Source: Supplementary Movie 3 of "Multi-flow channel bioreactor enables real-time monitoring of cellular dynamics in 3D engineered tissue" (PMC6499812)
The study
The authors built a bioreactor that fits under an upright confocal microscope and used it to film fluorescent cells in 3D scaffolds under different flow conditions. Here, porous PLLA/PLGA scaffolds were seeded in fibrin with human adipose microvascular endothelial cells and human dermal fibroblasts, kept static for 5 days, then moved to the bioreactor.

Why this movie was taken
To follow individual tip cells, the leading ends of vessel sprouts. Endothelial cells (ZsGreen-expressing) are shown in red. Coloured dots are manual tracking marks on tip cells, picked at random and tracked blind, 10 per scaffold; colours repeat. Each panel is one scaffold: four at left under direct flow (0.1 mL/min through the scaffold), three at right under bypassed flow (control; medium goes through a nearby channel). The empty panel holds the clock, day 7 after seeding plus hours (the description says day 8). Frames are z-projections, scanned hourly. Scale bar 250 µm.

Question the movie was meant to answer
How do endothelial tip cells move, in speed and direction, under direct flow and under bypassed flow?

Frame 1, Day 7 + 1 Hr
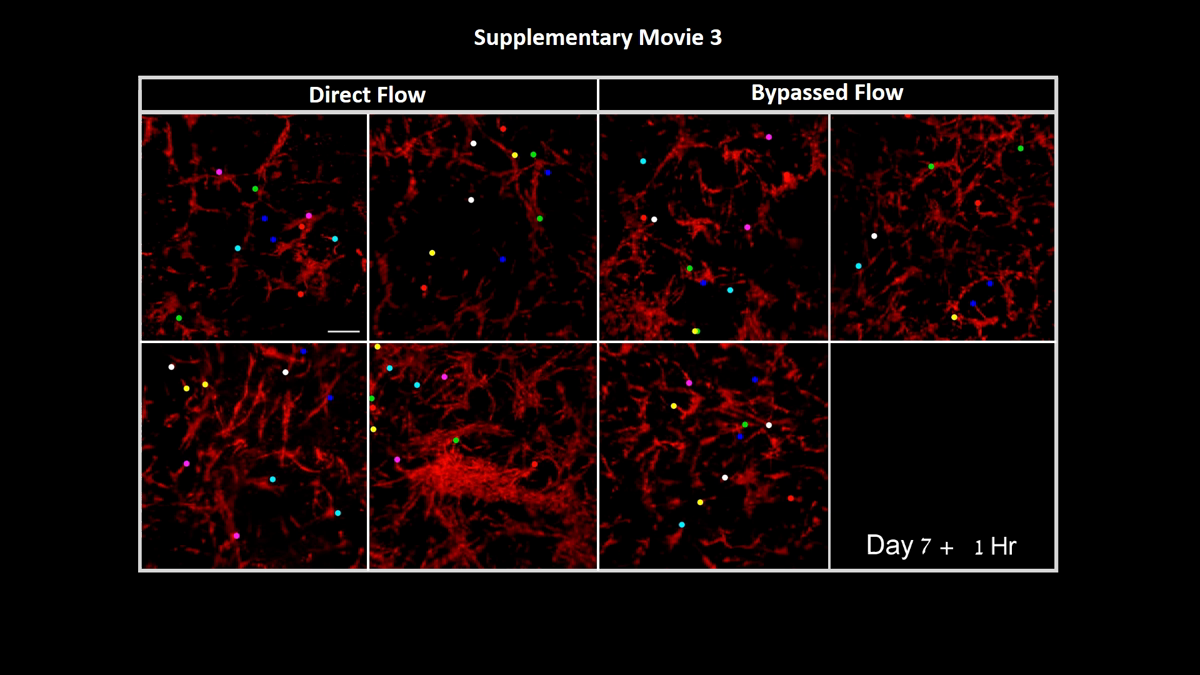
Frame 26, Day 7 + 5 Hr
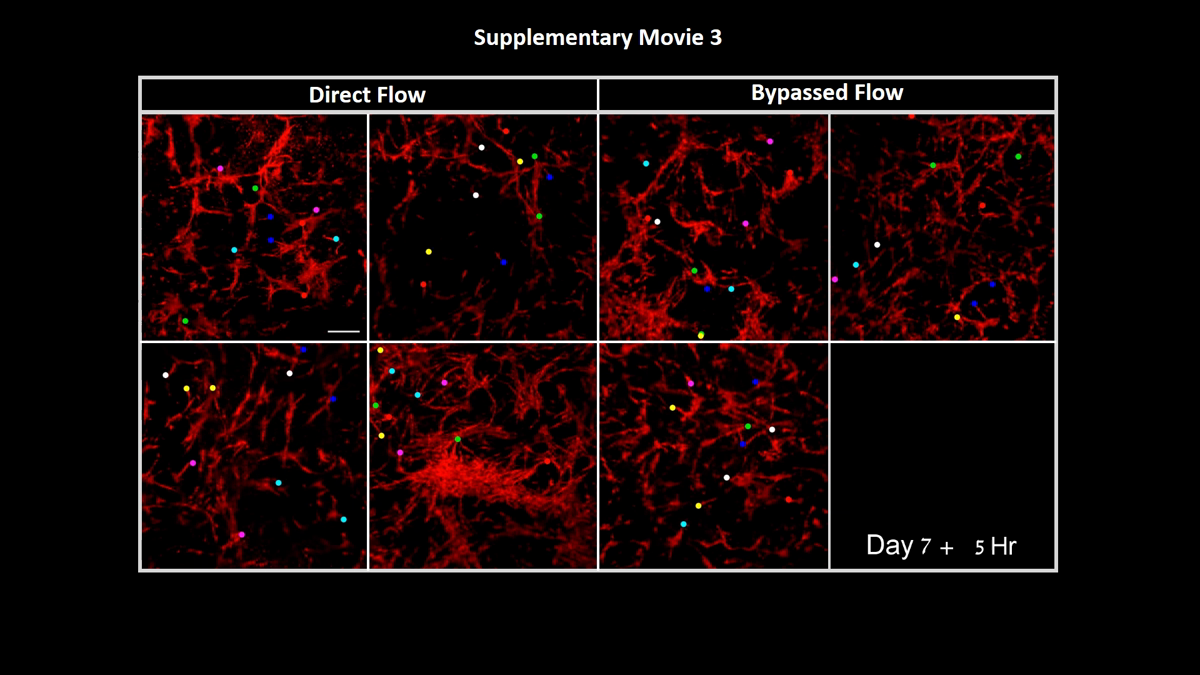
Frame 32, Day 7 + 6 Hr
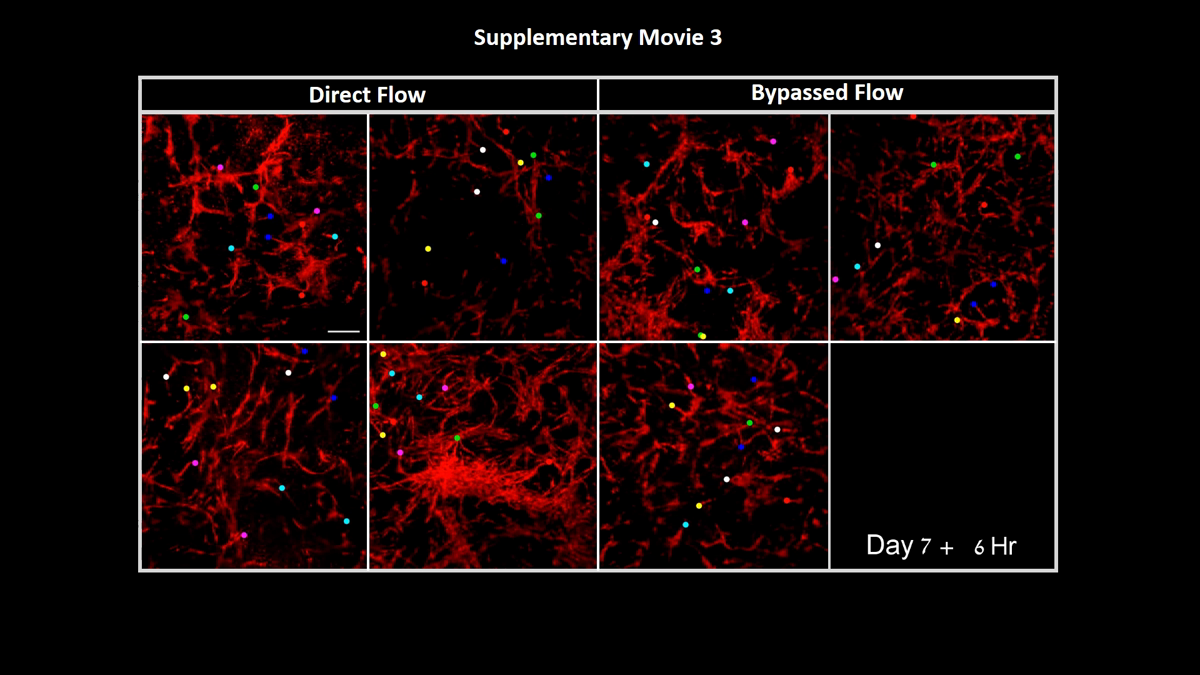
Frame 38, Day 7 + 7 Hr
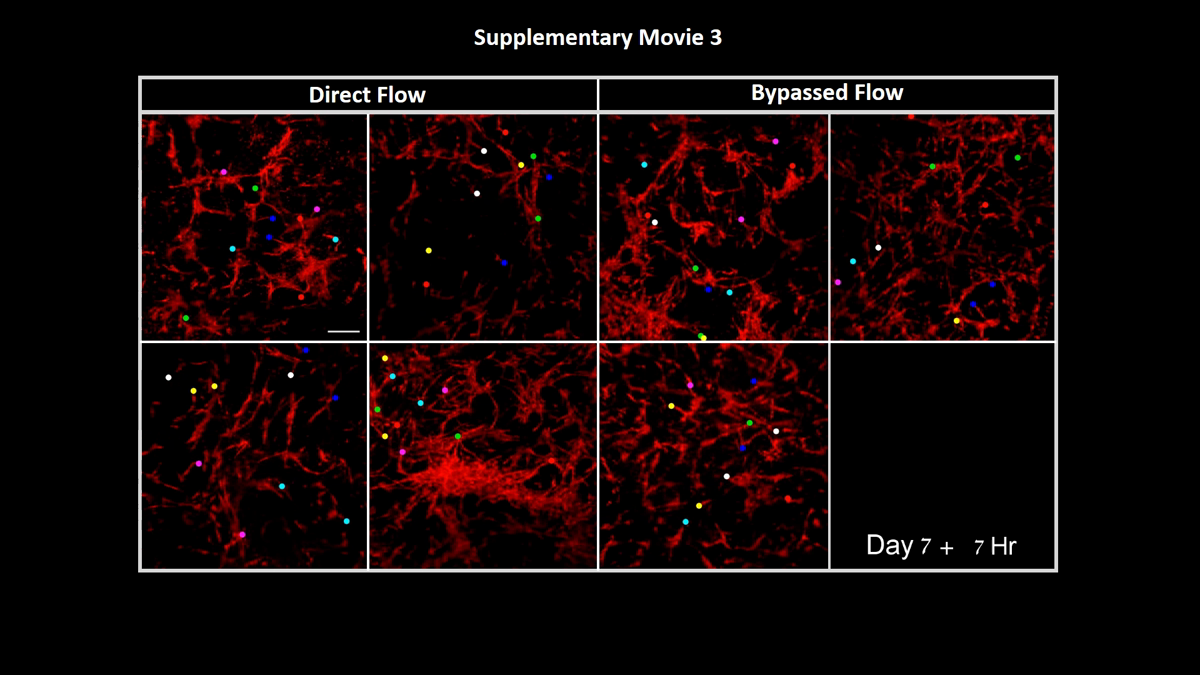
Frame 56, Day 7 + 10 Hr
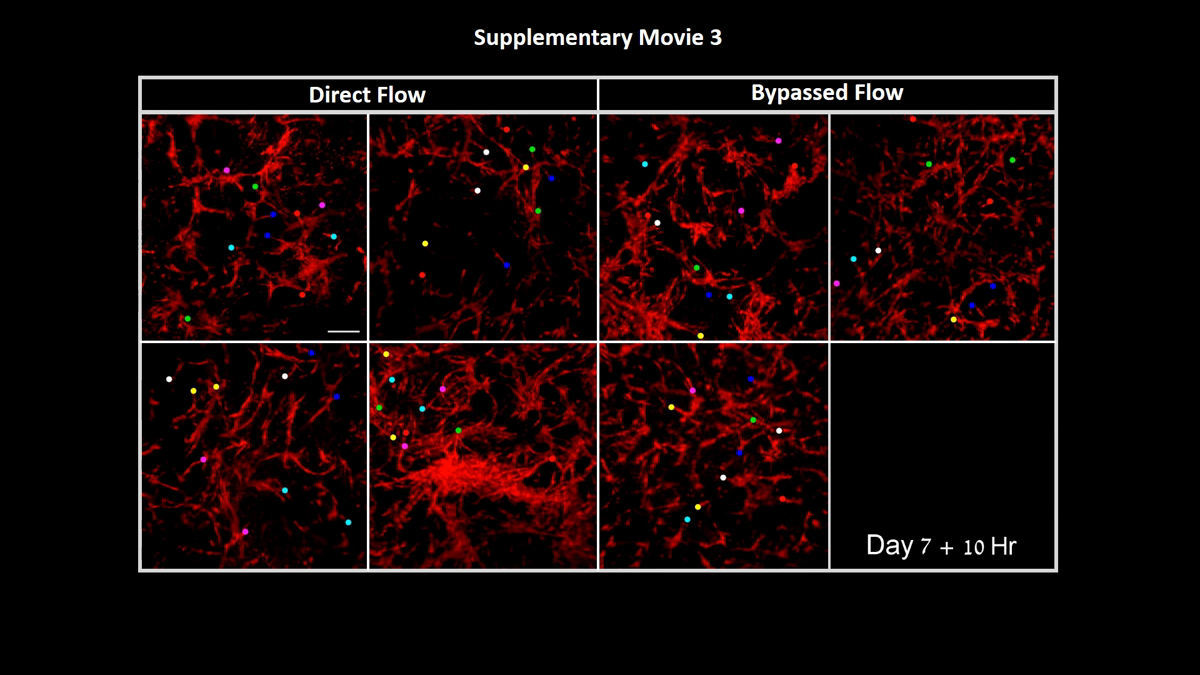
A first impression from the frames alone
Four tips from different starting points gather at one spot beside the mat. The notes describe tips drifting toward the mat and one late pair closing. Over the whole movie the pattern is tighter: four neighbouring tips come together at one spot just outside the mat. On the close-ups their span shrinks from roughly 590 µm at 1 h to about 270 µm at 25 h and about 150 µm at 31 h. They arrive from different sides, so rigid drift cannot do this. Possible causes are a local chemoattractant source such as a fibroblast cluster, a contractile focus that reels the gel in, or tips guided along fibrin tracks toward a new vessel node. No join is resolved.

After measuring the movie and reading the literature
Vessel tips funnel toward a shrinking cell mat
In one of seven filmed tissues, four growing vessel tips close from about 590 to 180 µm apart over 30 hours, probably mostly by their own advance, but their meeting place is no lasting node: 7 of the 8 tips I could track approach a dense, shrinking cell mat nearby.

In the direct-flow scaffold with a dense endothelial mat, four tracked tips come together. Their largest separation falls from 591 µm to 258 µm at 25 h and 176 µm at 31 h, as the first reader said. It is regional: every one of 70 foursomes of the 8 tips I could track there shrinks, against 146 of 637 in the six other scaffolds. A random-direction null gives p = 0.002, about 0.014 corrected. Micrometres are uncertain because scale bars and Methods disagree; true distances are probably 1.3-1.4 times larger.

The cause was not imaged, and the test of passive pull is imperfect, because my trackers recover only part of real tip motion. With that said, Movie 2 shows the same scaffold without dots, and the gel or network around the tips does drift their way. Carried on this background, the four starting points would still be 528 µm apart; amplifying it 2.5-fold, to roughly the tips' own travel, leaves 427. One tip travels against the local flow. So active sprout advance probably dominates, with passive pull as helper.

Is there a special spot? Probably not. Seven of 8 tips end closer to the mat centre and one goes away; by eye one red tip also goes away. The mat shrinks meanwhile. The four headings cross between the spot and the mat in most bootstrap draws, but 11% do not, so a target at the spot is not excluded. Movie 2 runs on after the dots end: parallel strands pass through the spot at 41-55 h and no node remains. The gathering looks like a snapshot of a wide converging stream. Tension, aligned fibrin, fibroblasts and soluble factors all remain possible guides.

The paper plots these paths from a shared origin (Fig. 4b), hiding convergence, and Fig. 3 gives only mean angles. It credits less isotropic movement to flow. This one scaffold supplies the longest, most aligned paths. Without it the direct-versus-bypass difference in net displacement weakens (p 0.0008 to 0.038) but survives; path length did not differ either way (p 0.27 and 0.66; red tips missing). That is a caution, not a refutation.

Nearest known is endothelial movement toward contractile spheroids (PMC4773852), with mutual approach through deformed matrix (PMC10797481) and cluster thinning in similar constructs (PMC4673462). What is left is one unreplicated case in 1 of 7 scaffolds, whose mechanism is untested.

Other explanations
1. Pure gel/network strain (about 12%). Against: the flow test above, and green-middle moves 265 µm opposite to local flow (-32 µm). For: optical flow passed a synthetic shift-and-shrink control (0.04 px) but at the tips recovers only part of their motion; patch matching recovered 21-24% and the ridge tracker failed its tip-start control. Amplification assumes the loss is uniform. Unlikely to dominate, not excluded.
2. Chemoattractant point or fibroblast cluster at the spot (about 11%). Against: focus usually beyond the spot, strands later cross it. For: the focus test is not significant. No fibroblast channel.
3. New vessel node (about 5%). Against: none seen to 55 h; the upper magenta strand appears by eye to bend to the ring on its right.
4. Coincidence, edge starts and choosing four tips after the fact (about 12%). Against: p about 0.014 corrected; 70 of 70 foursomes shrink. For: one scaffold, and the null does not model a shared direction or edge selection.
5. Tips at different depths: does not change the xy convergence but would make 'meeting' apparent only. Cannot be run; the z range was 400-600 µm.

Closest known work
Nearest: PMC4773852 (opened at passages). Contractile tumour spheroids orient collagen over long range and microvascular endothelial cells move toward them. Same: directed endothelial movement toward a dense focus. Differs: tumour cells, collagen, fibres imaged and cut; here an endothelial mat in fibrin and scaffold, with no fibres or forces imaged. Left as new: only the case itself.
PMC4673462 (opened at passages): similar static constructs; sprouts from separate clusters anastomose, clusters thin, no preferred direction. Differs: here tips head toward a cluster and leave no lasting junction.
PMC10797481 (opened at passages): endothelial cells approach each other through cell-force matrix displacement. Differs: patterned cells on synthetic fibres.
PMC6713949, PMC6946139, PMC6145399: search openings only.

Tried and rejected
Patch matching: recovers 21-24% of known tip motion, so no ceiling on passive drift. Pooled kymograph slopes: pinned near zero by static structure. Ridge tracker: fails its tip-start control; weak evidence only. Colour segmentation of red dots: unreliable on red tissue, omitted. Rigid drift: cannot change distances between dots. A first version put the target firmly beyond the spot; the bootstrap (89%) made me soften that.

